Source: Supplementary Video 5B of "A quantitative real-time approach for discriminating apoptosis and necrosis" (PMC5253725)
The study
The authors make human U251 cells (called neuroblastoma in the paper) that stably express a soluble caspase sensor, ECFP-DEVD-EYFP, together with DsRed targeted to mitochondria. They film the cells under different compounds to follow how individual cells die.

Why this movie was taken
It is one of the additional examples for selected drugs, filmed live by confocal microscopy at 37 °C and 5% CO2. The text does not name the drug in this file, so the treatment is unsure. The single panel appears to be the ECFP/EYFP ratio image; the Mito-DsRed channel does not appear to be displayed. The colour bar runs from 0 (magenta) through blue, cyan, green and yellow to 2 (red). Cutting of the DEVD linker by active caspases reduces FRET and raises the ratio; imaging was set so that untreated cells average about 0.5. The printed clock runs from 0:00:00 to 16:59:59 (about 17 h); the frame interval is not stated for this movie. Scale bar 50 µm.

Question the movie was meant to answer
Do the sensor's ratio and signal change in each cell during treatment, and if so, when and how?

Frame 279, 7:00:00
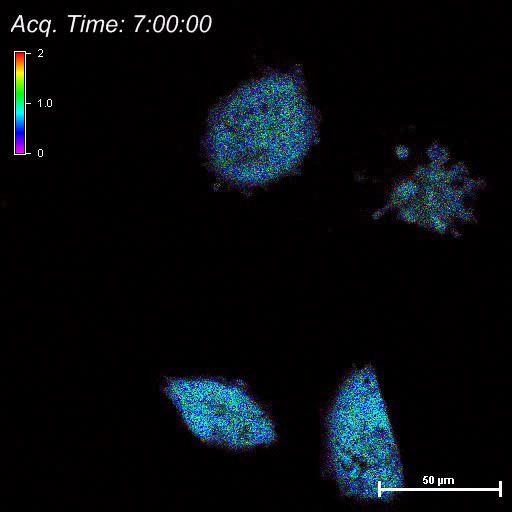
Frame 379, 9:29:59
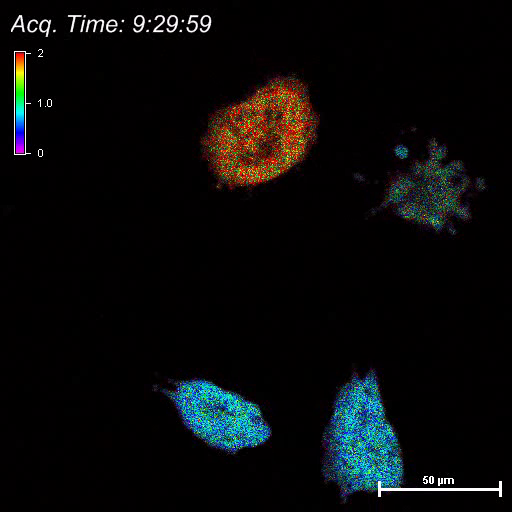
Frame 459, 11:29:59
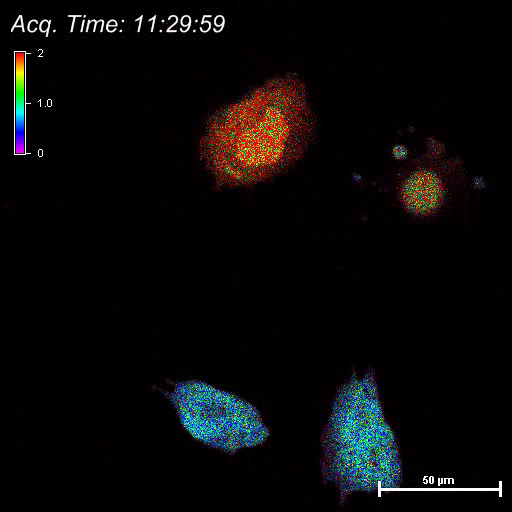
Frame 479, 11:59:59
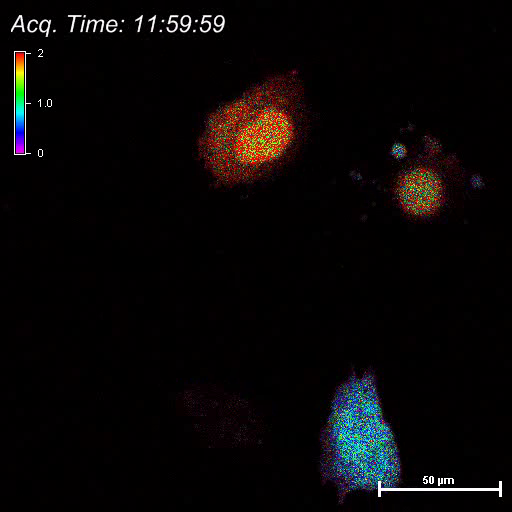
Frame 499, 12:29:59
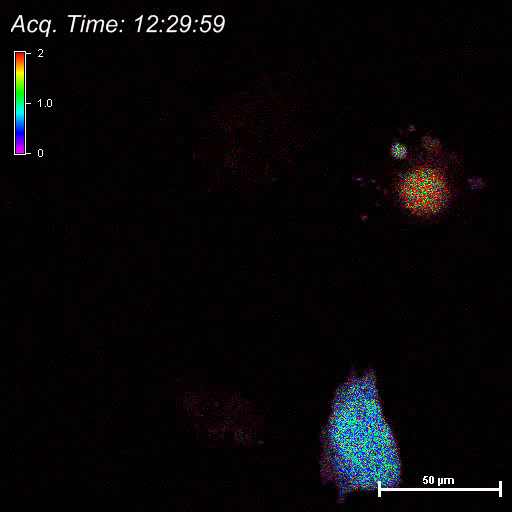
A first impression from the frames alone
A pinched-off sphere keeps mostly uncut sensor for hours while its parent cell cleaves its own. Seen: the sphere stands apart by 7:00, before any clear ratio rise in its parent. It stays low in ratio at 9:30-10:30 while the body climbs to about 1.7, drifts only to about 1, and is gone by 13:00. Inference: it sealed off before caspases became fully active, so it kept cytosol from before activation. It also works as a natural control: any optical drift common to the field, such as EYFP bleaching, should be no larger than the sphere's own drift, so the body's rise is mostly real cleavage. The notes flag its sealing but not this control use. The slow drift could instead be weak trapped caspase activity. The sphere's exact connection out of plane is unknown.

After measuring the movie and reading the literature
Detached cell droplet mostly escapes its neighbour's caspases
In one dying cell, a droplet about 6 µm across lying beside it kept its caspase sensor almost uncut for roughly 1.5 hours after the cell and a still-attached bleb began cutting theirs, then probably cut about a fifth of it before its signal vanished.

What could not be tested comes first. This is one sphere beside one cell, filmed every 30 minutes (35 real images). Its budding was not seen, there is no z-stack or bleaching test, and 0 of 4 independent movies opened gave a repeat whose parent could be traced.

The observation itself holds. The droplet lies beside a U251 cell treated with valinomycin (drug named in Supplementary Figure S1) from 7:00 to 12:30. In the ratio movie it reads 0.66 at 7:00 and 0.72 at 10:00 while the cell climbs from 0.69 to 1.12; at 11:00 they are 0.79 and 1.48. The first reader's 1.7 at 10:30 is too high.

Video 5A is the merged movie of the same field, so the two colours could be measured separately. By 10:30 the droplet's blue/green ratio has moved from 0.77 to 0.85, about as much as an uncut neighbouring cell (0.75 to 0.81). The dying cell reaches 1.36 and a bleb still attached to it 1.42. The estimated cut fraction is then about 0.03 in the droplet, 0.44 in the cell and 0.59 in the bleb. Being small or dim does not make an object look uncut: the bleb is dimmer in green, and at 11:00-12:00 every low-reading patch in the body mask turned out to lie on another separate fragment. Of four separate fragments at 11:00, three read low (0.80-0.95); the fourth, very faint, read 1.22.

The likeliest reading is that the droplet was isolated before caspases fired. In continuous cytosol diffusion evens out caspase cleavage (PMC2831829), and the attached bleb behaves that way. Isolation, sealing and parentage remain inferred; debris or a hidden tether could also give this picture. Its lack of mitochondrial signal may contribute, but the attached bleb, also poor in it, still cleaved.

The claim that the droplet is a natural control needs narrowing. Late on it exceeds matched patches of the uncut cell (0 of 62 reach it at 12:00), so it probably cleaves about a fifth of its sensor or leaks. The ratio movie does not show this cleanly, and one earlier reading at 8:30 was also high. The uncut cells are the better standard, and they confirm that the cell's rise is cleavage.

The paper prints the droplet in Supplementary Figure S1 but does not discuss it; its flow-cytometry supplements cannot show it. CCCP movies hold unlinked low- and high-ratio fragments. What is new is one clear example of an expected principle.

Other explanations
1. Debris from another cell that settled there. It appears between two frames 30 min apart, with no budding seen. Brightness and ratio fit this cell and other specks appear nearby at about the same time, but parentage is untested. About 15%.

2. Thin out-of-plane tether with restricted exchange. No in-plane bridge; could explain the late 0.2. About 12%.

3. Lack of mitochondria rather than isolation. The attached top bleb, also poor in Mito-DsRed, did cleave, so this alone is not enough; it may contribute alongside isolation. Untested.

4. Small-object, background or autoscale artefact. Contradicted by locally subtracted channels, by the attached bleb at lower green signal, and by size-matched discs: at 11:00-12:00 every body disc that read at or below 1.06 lay on the right-hand fragment, not on the body. About 4%. Ratio-movie values from 12:30 are unreliable because the display background rises.

5. EYFP bleaching explains the body's rise. Contradicted: the uncut cell drifts only 0.75 to 0.85.

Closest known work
Nearest opened: PMC2831829 (passages). A CFP-DEVD-YFP probe in HeLa plus modelling shows diffusion makes effector caspase cleavage uniform in continuous cytosol; a more than 10,000-fold diffusion block would be needed to keep differences. Same principle and probe type; different: no detached piece. What is left as new: one example of a separate fragment staying mostly uncut beside a cleaving cell.

PMC4883394 (opened, passages): soluble caspase sensor gives a global all-or-nothing response, anchored one shows local differences; no detached pieces in the passages read.

PMC3121597 (opened, passages): anchored sensors resolve local caspase activation in attached neurites.

PMC4490561 (opened, passages): apoptotic bodies shear off beaded protrusions, exclude nuclear contents, carry mitochondria only sporadically; no caspase ratio per body in the passages read.

PMC12401683, PMC6288192 (search openings only): apoptotic bodies and lysis.

Searches cover PMC titles and abstracts only, so absence is weak evidence.

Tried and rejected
Small-object bias: tested with matched discs and an attached bleb, not supported. At first a few body discs seemed as low as the sphere; a check traced those at 11:00-12:00 to the right-hand fragment, and at 10:30 to that fragment plus a few at 1.00-1.05 near x427, y141, still above the sphere's 0.85.

Field-wide EYFP drift: measured in the uncut cell, too small.

Budding between 5:00 and 7:30: looked for, not resolved.

CCCP repeat: small objects counted and one region followed over time; no parent could be assigned, so no repeat is claimed.

'Shown to cleave late' was weakened to 'probably': the ratio movie is not monotonic and one earlier reading (8:30) was also high.

